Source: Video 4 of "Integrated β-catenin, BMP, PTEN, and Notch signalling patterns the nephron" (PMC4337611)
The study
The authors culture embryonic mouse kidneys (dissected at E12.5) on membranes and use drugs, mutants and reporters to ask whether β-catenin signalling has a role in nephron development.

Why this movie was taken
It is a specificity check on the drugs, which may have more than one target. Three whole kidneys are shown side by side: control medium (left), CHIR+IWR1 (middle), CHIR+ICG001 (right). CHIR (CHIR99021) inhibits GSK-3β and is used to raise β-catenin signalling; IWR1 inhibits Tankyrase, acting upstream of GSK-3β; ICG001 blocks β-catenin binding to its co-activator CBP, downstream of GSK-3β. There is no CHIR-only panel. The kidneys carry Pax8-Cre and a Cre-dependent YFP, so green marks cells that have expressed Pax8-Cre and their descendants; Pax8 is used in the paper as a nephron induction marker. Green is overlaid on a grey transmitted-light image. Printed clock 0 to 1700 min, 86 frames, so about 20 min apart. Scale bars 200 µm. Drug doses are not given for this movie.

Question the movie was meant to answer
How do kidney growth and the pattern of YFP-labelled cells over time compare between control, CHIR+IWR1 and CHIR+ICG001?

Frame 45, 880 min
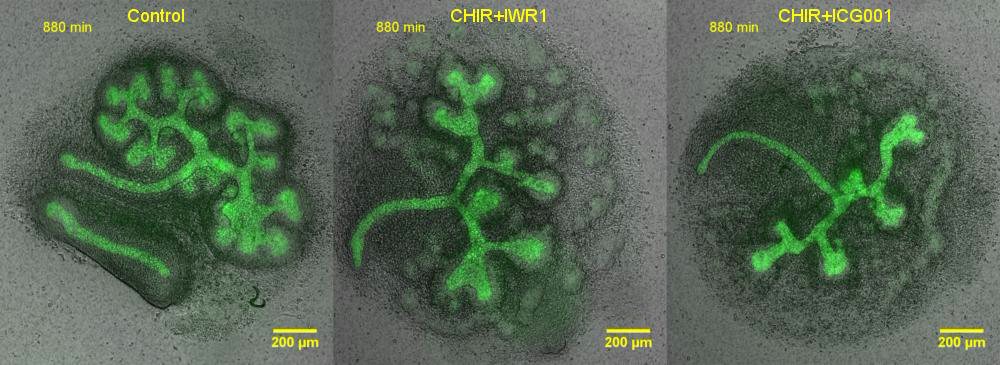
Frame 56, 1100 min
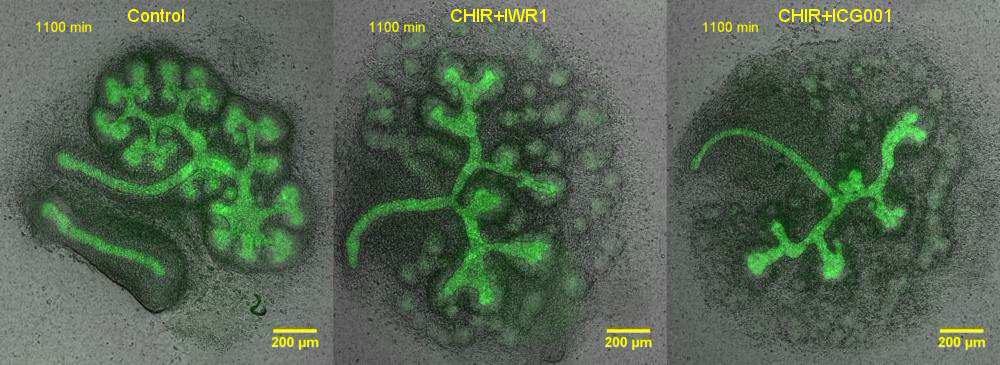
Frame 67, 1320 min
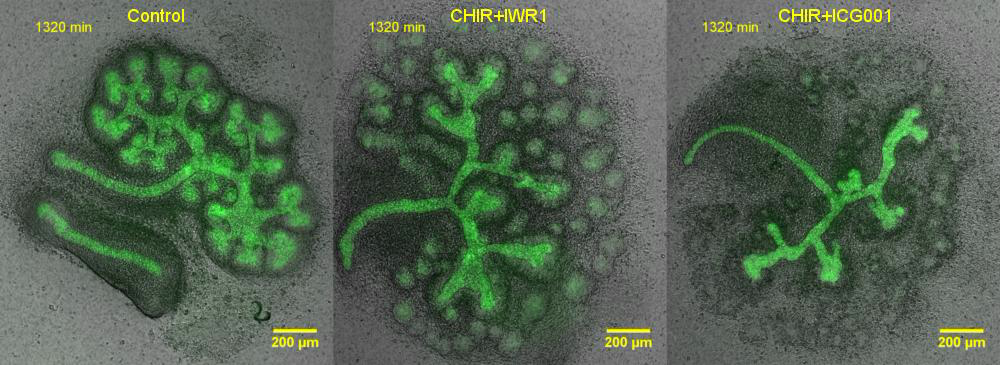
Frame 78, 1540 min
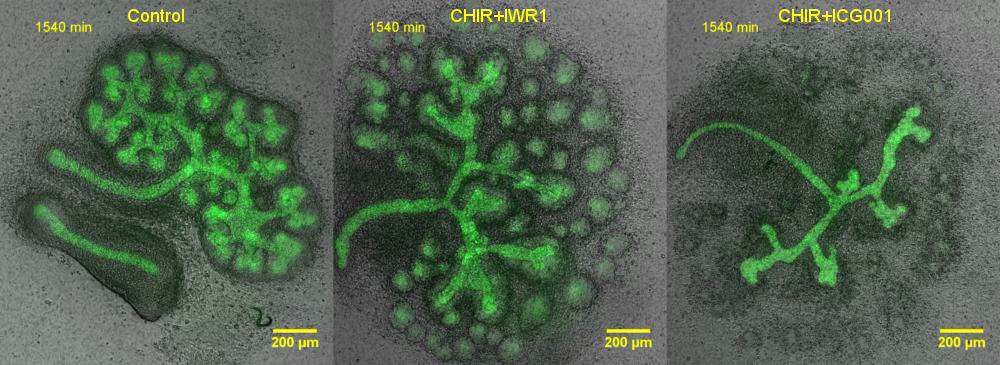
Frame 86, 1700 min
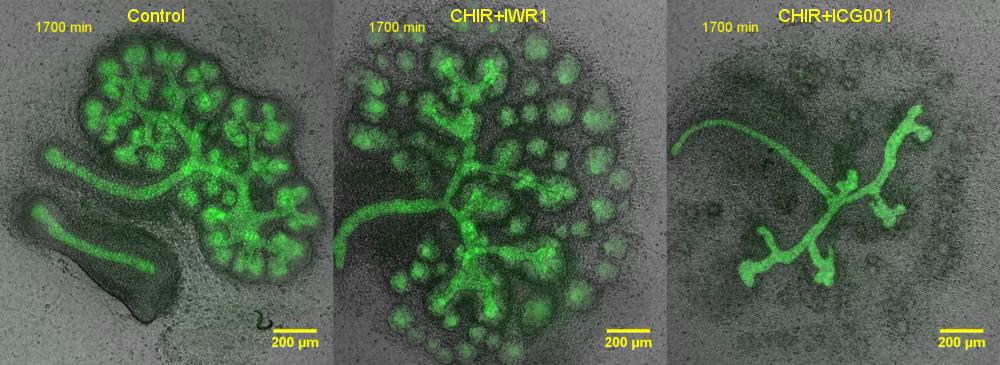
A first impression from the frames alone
The normal order of induction looks reversed: distant mesenchyme labels first and tip-hugging mesenchyme last. Seen: scattered bodies far from any tip are distinct by 660-880 min and brighten steadily, whereas collars around the tips become lumpy and labelled mainly after about 1440-1540 min. In control, labelled bodies appear close to branches. Established: nephron progenitors are held beside ureteric tips, and bud signals both maintain and induce them. Inference: the tip niche may actively delay commitment (for example through Wnt11, FGF or BMP7 context) even while GSK-3β is inhibited throughout the organ, so distance from a tip could set the timing of response. If so, local protection would be partly independent of GSK-3β inhibition.

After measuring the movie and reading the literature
Kidney stem cells beside tube tips commit later
In one drug-treated mouse kidney, clumps away from the branching tubes crossed a nephron-label threshold before the cells wrapped round the tube tips, and in one kidney of a second movie such clumps also lost a stem-cell marker sooner; timing was not graded with distance, half-rise times were equal, and the cause is untested.

What is missing comes first. No movie here removes the tips, blocks a tip signal, or reports Pax8 without the Cre delay, and each condition is one kidney. The cause is therefore untested. The one test of mechanism I could run, timing against distance, came out against a gradient: rho -0.06, n=34 bodies.

Nephron progenitors sit as caps around ureteric tips. With GSK-3β inhibited, extra bodies form away from them. The first reader thought distant bodies label first and caps last, a reversal of the normal order.

In the one CHIR+IWR1 kidney, 34 of 34 separate bodies gain 5 green units, at a median 1070 min; 46 of 72 cap points do, with a median over all points of 1440 min. The lag holds at rises of 8 and 12. But half-rise times are equal, 1420 and 1440 min, with 31 cap points too weak to score, and the inner cap layer starts at 1000-1280 min at three of four tips. Caps lie in the halo of the bright bud. The lag is real as a threshold crossing, but depends on the measure.

Support comes from a different marker. In Video 3, one CHIR kidney, the Six2-GFP to RFP ratio begins higher in ectopic bodies than in caps (0.83 against 0.70 at 400 min) and is lower at all 16 sampled times from 560 to 1760 min. The gap is clear at 720-880 min, but almost nil at 1120, 1200 and 1760 min, where some caps are as low as ectopic bodies. Display jumps and clipping limit this, and only 2-9 bodies were scored per frame. By eye the remaining GFP faces the bud.

Induction is not simply reversed. In Video 9 the one circled tree-bound aggregate is distinct by 660-900 min, before the circled ectopic body at about 1380 min.

My reading, about 50%, is that caps keep the progenitor state longer than detached cells. Hidden early label and mixed cap composition remain serious rivals; drug penetration is less likely.

The paper prints the Six2 stills (Figure 2-supplement 3) and end points (Figure 2-supplements 1, 2 and 4); I found no timing comparison in the passages read. The nearest opened paper shows that Wnt11 loss detaches progenitors and speeds differentiation. What is left as new is a timing difference under GSK-3β inhibition, in one kidney per reporter.

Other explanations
Rivals can act together, so the figures are not exclusive shares.
1. Spill-over and display limits hide early cap YFP, about 30%. For: cap baseline 24.2 vs 12.7; halo about 10 units; equal half-rise; inner ring starting at 1000-1280 min. Against: an additive halo alone does not delay a +5 rise; caps are flat while bodies gain 7 units from 440 to 1100 min. A fading halo could mask part of that gain. Video 3 uses a marker not driven in the bud.
2. Mixed composition: only part of each cap becomes nephron, so cap points rise less and cross later, about 30%. For: 26 of 72 never cross; equal half-rise. Against: bud-facing Six2 retention.
3. Drug penetration from outside, about 10%. For: ectopic bodies are peripheral. Against: bodies under 100 µm from the bud (n=4) have half-rise 1450 min vs 1390 min beyond 180 µm (n=20), overlapping; the bud responds to CHIR in the paper (Figure 2-supplement 1C).
4. Full reversal of induction order, under 10%. Against: Video 9, TCF/Lef-positive tree-bound aggregate distinct at 660-900 min; circled ectopic body condenses near 1380 min from a faint shell already visible at 900 min (one of each, different reporter).
5. Cre-to-YFP delay: shifts absolute times; would explain the order only if Cre levels differ. Not testable here.

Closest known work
Nearest opened: PMC6281319 (by passages): loss of tip-derived Wnt11 loosens progenitor attachment to tips and speeds differentiation. Same: tip attachment restrains commitment. Differs: mutant, no GSK-3β inhibitor. Left as new: the cap-versus-detached difference in timing under GSK-3β inhibition, in one kidney per reporter.
PMC4337611 (source, by passages): names ectopic and tree-bound nephrons and prints the Six2 stills; no timing comparison found.
PMC4400645 (by passages): PI3K inhibition and CHIR promote nephron differentiation, with Six2 loss in similar cultures; no near-versus-far timing in the passages read.
PMC7924951, PMC11463962 (abstracts only): CHIR dose switches isolated progenitors between renewal and commitment; no position.
PMC4468097 (abstract only): maintaining Six2+ cells in aggregates needs ureteric bud cells.

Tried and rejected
First bud mask kept only the largest component and failed between frames; replaced by a frame-34 mask carried by flow, which drifts at the top tips late. First-pass +5 onset by local contrast gave rho +0.31 with distance, p=0.04, n=46, meaning nearer points earlier, against the reader's reading; it included near-bud points with 0-min onsets from halo, and it vanished at +10 (rho 0.08) and half-rise (-0.07). The left-tip ring fell below baseline and never crossed +5 in the outer ring. First Video 3 segmentation found too few ectopic bodies; redone. A lumpiness index for caps in Video 3 was flat (0.22-0.25), so late break-up of caps is by eye only.

